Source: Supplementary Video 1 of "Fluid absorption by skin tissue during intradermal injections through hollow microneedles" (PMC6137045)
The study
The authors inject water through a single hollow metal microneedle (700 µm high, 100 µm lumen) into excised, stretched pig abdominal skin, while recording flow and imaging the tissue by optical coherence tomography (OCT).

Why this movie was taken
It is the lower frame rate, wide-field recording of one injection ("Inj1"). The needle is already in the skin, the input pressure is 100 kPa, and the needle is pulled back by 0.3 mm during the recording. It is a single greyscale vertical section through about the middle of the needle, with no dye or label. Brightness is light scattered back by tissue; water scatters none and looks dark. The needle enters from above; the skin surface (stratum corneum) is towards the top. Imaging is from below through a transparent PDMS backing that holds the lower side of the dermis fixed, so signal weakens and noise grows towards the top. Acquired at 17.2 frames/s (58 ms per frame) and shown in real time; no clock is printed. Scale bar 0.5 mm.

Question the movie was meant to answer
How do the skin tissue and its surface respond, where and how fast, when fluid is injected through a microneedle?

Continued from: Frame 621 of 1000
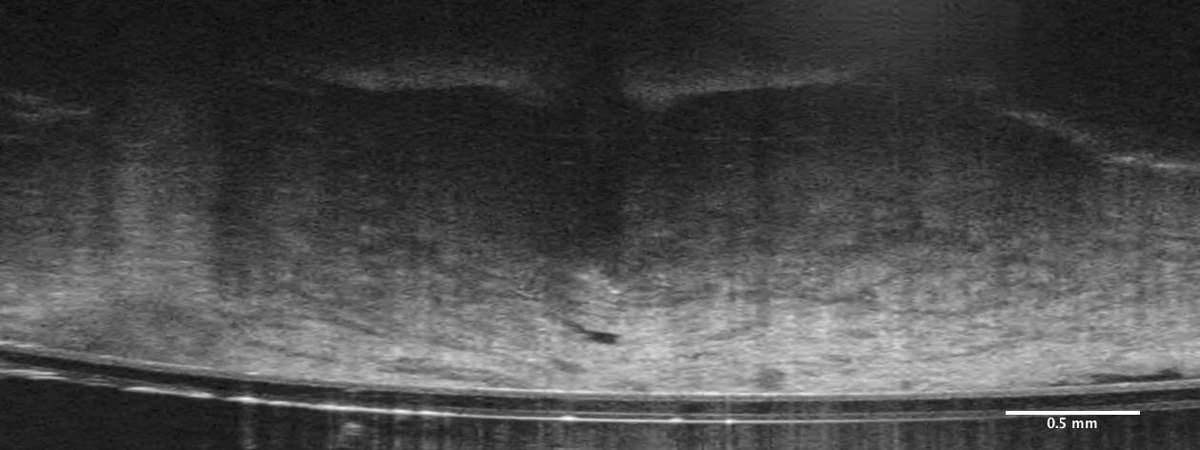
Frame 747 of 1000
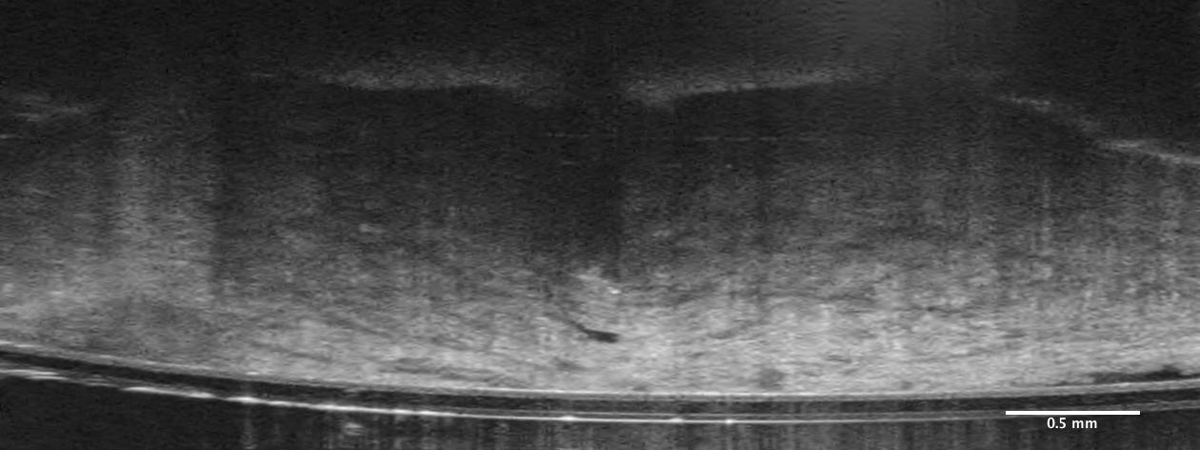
The outer dermis is still gaining height, both by storing water and by lifting off its backing, while the tissue nearer the needle slows. Over 7.3 s the skin about 2 mm from the shaft climbs steadily, again by roughly 0.05 mm at its inner end and 0.02–0.03 mm farther out. The segment closer in, about 1.6 mm out, rises about 0.05 mm, roughly a quarter slower than before. The region taking up water is therefore probably still shifting outward, and the inner part may be approaching its limit.

Within the flank, about 1.7 mm from the shaft, the middle dermis rises only 0.01–0.02 mm while the upper dermis rises 0.05–0.06 mm. Much of the expansion there lies toward the free surface, where the dermis grows diffusely darker without a pool. Farther out, the gap above the backing enlarges by nearly half and thickens to about 0.055 mm, and lifting of the deepest dermis supplies around 40% of the surface rise about 2.1 mm out. Water filling the gap and simple detachment remain indistinguishable.

The deep cleft persists as a thin slit and does not grow. On the opposite flank the surface 1.3 and 1.8 mm out rises about 0.03 mm, but skin 2 mm out hardly moves, supporting uneven spread.

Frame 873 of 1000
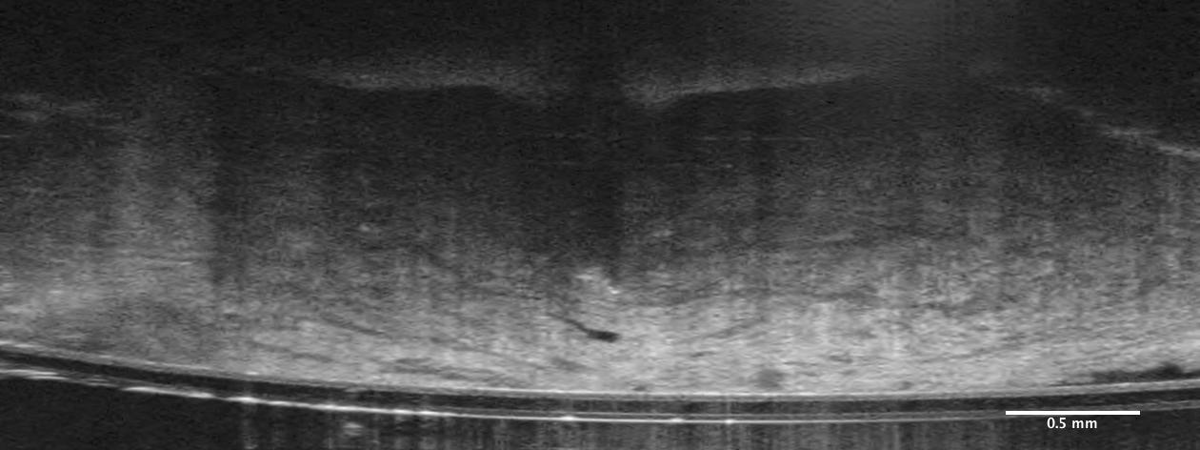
The outer dermis is still rising at a nearly unchanged pace after more than 40 s of uptake, while the skin nearer the needle continues to slow. Over 7.3 s the segment about 2 mm from the shaft again rises steadily, by roughly 0.045 mm at its inner end and 0.03 mm farther out. The segment closer in, about 1.6 mm out, climbs about 0.044 mm, less than in the preceding interval, so uptake probably continues to shift outward. This flank has not reached a storage limit, but its inner part may be nearing one.

About 1.9 mm out, the middle dermis rises about 0.03 mm, the lower dermis less than 0.01 mm and the surface 0.04–0.05 mm, so most of the local expansion lies between the lower dermis and the surface. Diffuse darkening deepens in this upper dermis without a pool, probably because water is separating many small collagen bundles there, although loss of signal through thickened tissue also contributes.

The gap above the backing keeps growing, by about a fifth, to roughly 0.06 mm thick, and lifting of the deepest dermis still supplies over a third of the rise about 2.1 mm out. It may hold water or only mark detachment. The deep cleft hardly changes. The opposite flank also lifts, by about 0.02 mm at 1.3 mm and 0.03 mm at 1.8 mm, but scarcely at 2 mm, keeping the spread uneven.

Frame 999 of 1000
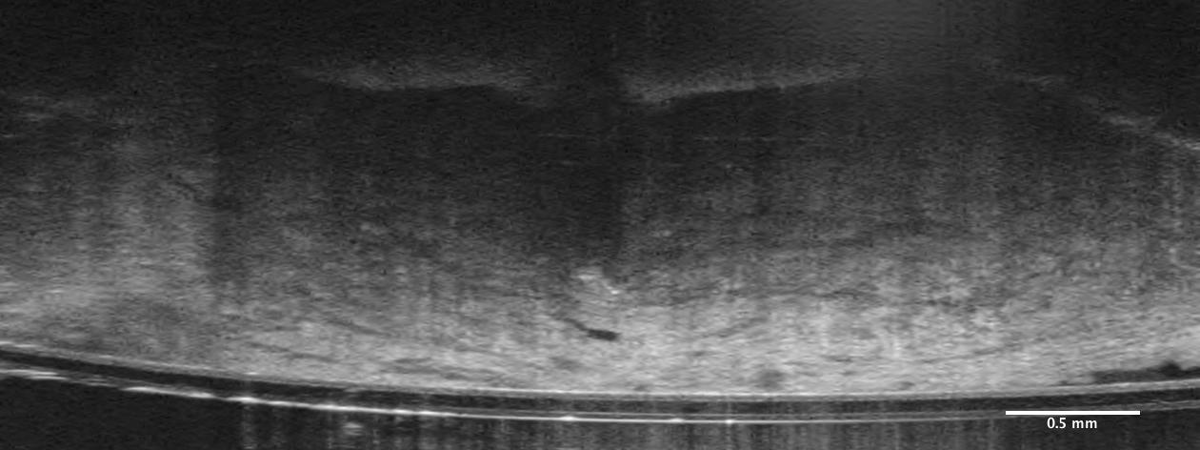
The dermis is still swelling as the recording ends, and tissue on the opposite flank may be splitting. About 1.5–1.6 mm from the shaft, a thin oblique dark line runs outward from a darker patch in the upper to mid-dermis there. It is faint and intermittent from the first couple of seconds of this interval and clearest at the very end. Water is probably parting collagen bundles along a weak interface, but tissue moving through the section could also explain it. The skin on that flank lifts by only about 0.02 mm at 1.3 and 1.8 mm from the shaft, so little volume need be involved.

On the more strongly swelling flank, the skin about 2 mm out again rises steadily, by roughly 0.04 mm at its inner end and 0.025 mm farther out, while skin 1.6 mm out slows a little more. The upper dermis remains diffusely dark without a pool. The gap above the backing grows by another seventh to about 0.07 mm thick, and lifting of the deepest dermis supplies about a third of the rise 2.1 mm out. The deep cleft shrinks by about a fifth. About 55 s after retraction, swelling of the mesh, chiefly upward and outward, therefore still seems the main store, with the basal gap a possible second one. No obvious leakage through the surface is visible in this section.

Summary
Pig dermis is a collagen–elastic mesh in hydrated matrix. Excised, it must store injected water or leak it. For the first 3 s the inserted needle probably compresses the dermis, which shows no response. Retraction at about 3.1–3.3 s relieves compression and opens small clefts below the tip. The needle then stays still, but the skin keeps rising, so water is probably entering under pressure. Clefts between collagen bundles join or appear up to about 5.6 s; later the upper one nearly vanishes and the deeper one stays small. Deformation first involves tissue out to about 1.3 mm, then concentrates in a sloping zone that moves away from the needle: the dermis above it rises, the dermis below is pressed down slightly, and tissue near the shaft almost stops moving. Skin 1.3 mm from the shaft rises between 8 and 22 s at an easing rate, and skin near 2 mm joins by about 29 s and is still rising at 58 s. The upper dermis darkens diffusely, consistent with water dispersed among bundles. From about 22–29 s the dermis also parts from its backing about 2 mm out, and this gap grows to about 0.07 mm by the end.

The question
The movie answers this partly. Within about 0.2 s of retraction, the nearby surface rises 0.06–0.07 mm (frames 57–61). The insertion dent then becomes a mound whose slope moves outward past 2 mm on one flank (frames 191, 495, 999). The surface about 1.6 mm out on that flank rises roughly 0.4 mm overall, with its rate halving after about 29 s. The surface nearer the shaft reaches the needle base by about 29–36 s. Because the needle is still, continued lift favours fluid swelling over recoil. Visible clefts stay too small to hold most of the water, so dispersed storage is likely. About 2.1 mm out, however, a third or more of the late rise is the whole dermis lifting off its backing. One unlabelled section cannot give absorbed volume, trace water directly or exclude leakage elsewhere.

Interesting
1. Clefts open early, then stop growing while swelling continues (frames 61–999). In the paper's second injection, clefts also open on retraction and largely vanish within about a second. Water may first split weak interfaces, then seep into the mesh; the clefts may instead be side features opened by retraction. Moderate confidence. Test with fluorescent tracer, volumetric OCT and collagen imaging, with and without flow.

2. The mound is lopsided (frames 495–999). On one flank skin beyond 2 mm lifts; on the other the surface also rises to the needle base about 1.1 mm out, but lift begins late and stays small at 1.8 mm and is nearly absent at 2 mm. Collagen orientation, stretch or a hair follicle could direct flow. The asymmetry is fairly certain in this section, its cause unknown. Test by rotating skin relative to its collagen direction and stretch, mapping the swelling in three dimensions.

3. A pocket opens and grows at the dermal base about 2 mm out (frames 371–999). Water may reach the backing, or the rising dermis may peel away, possibly before water fills in. Its roughly fivefold growth after 29 s is certain, its contents are not. It also means that surface lift there overstates swelling of the mesh. Test with dyed water, stronger adhesion and dry mechanical lifting.

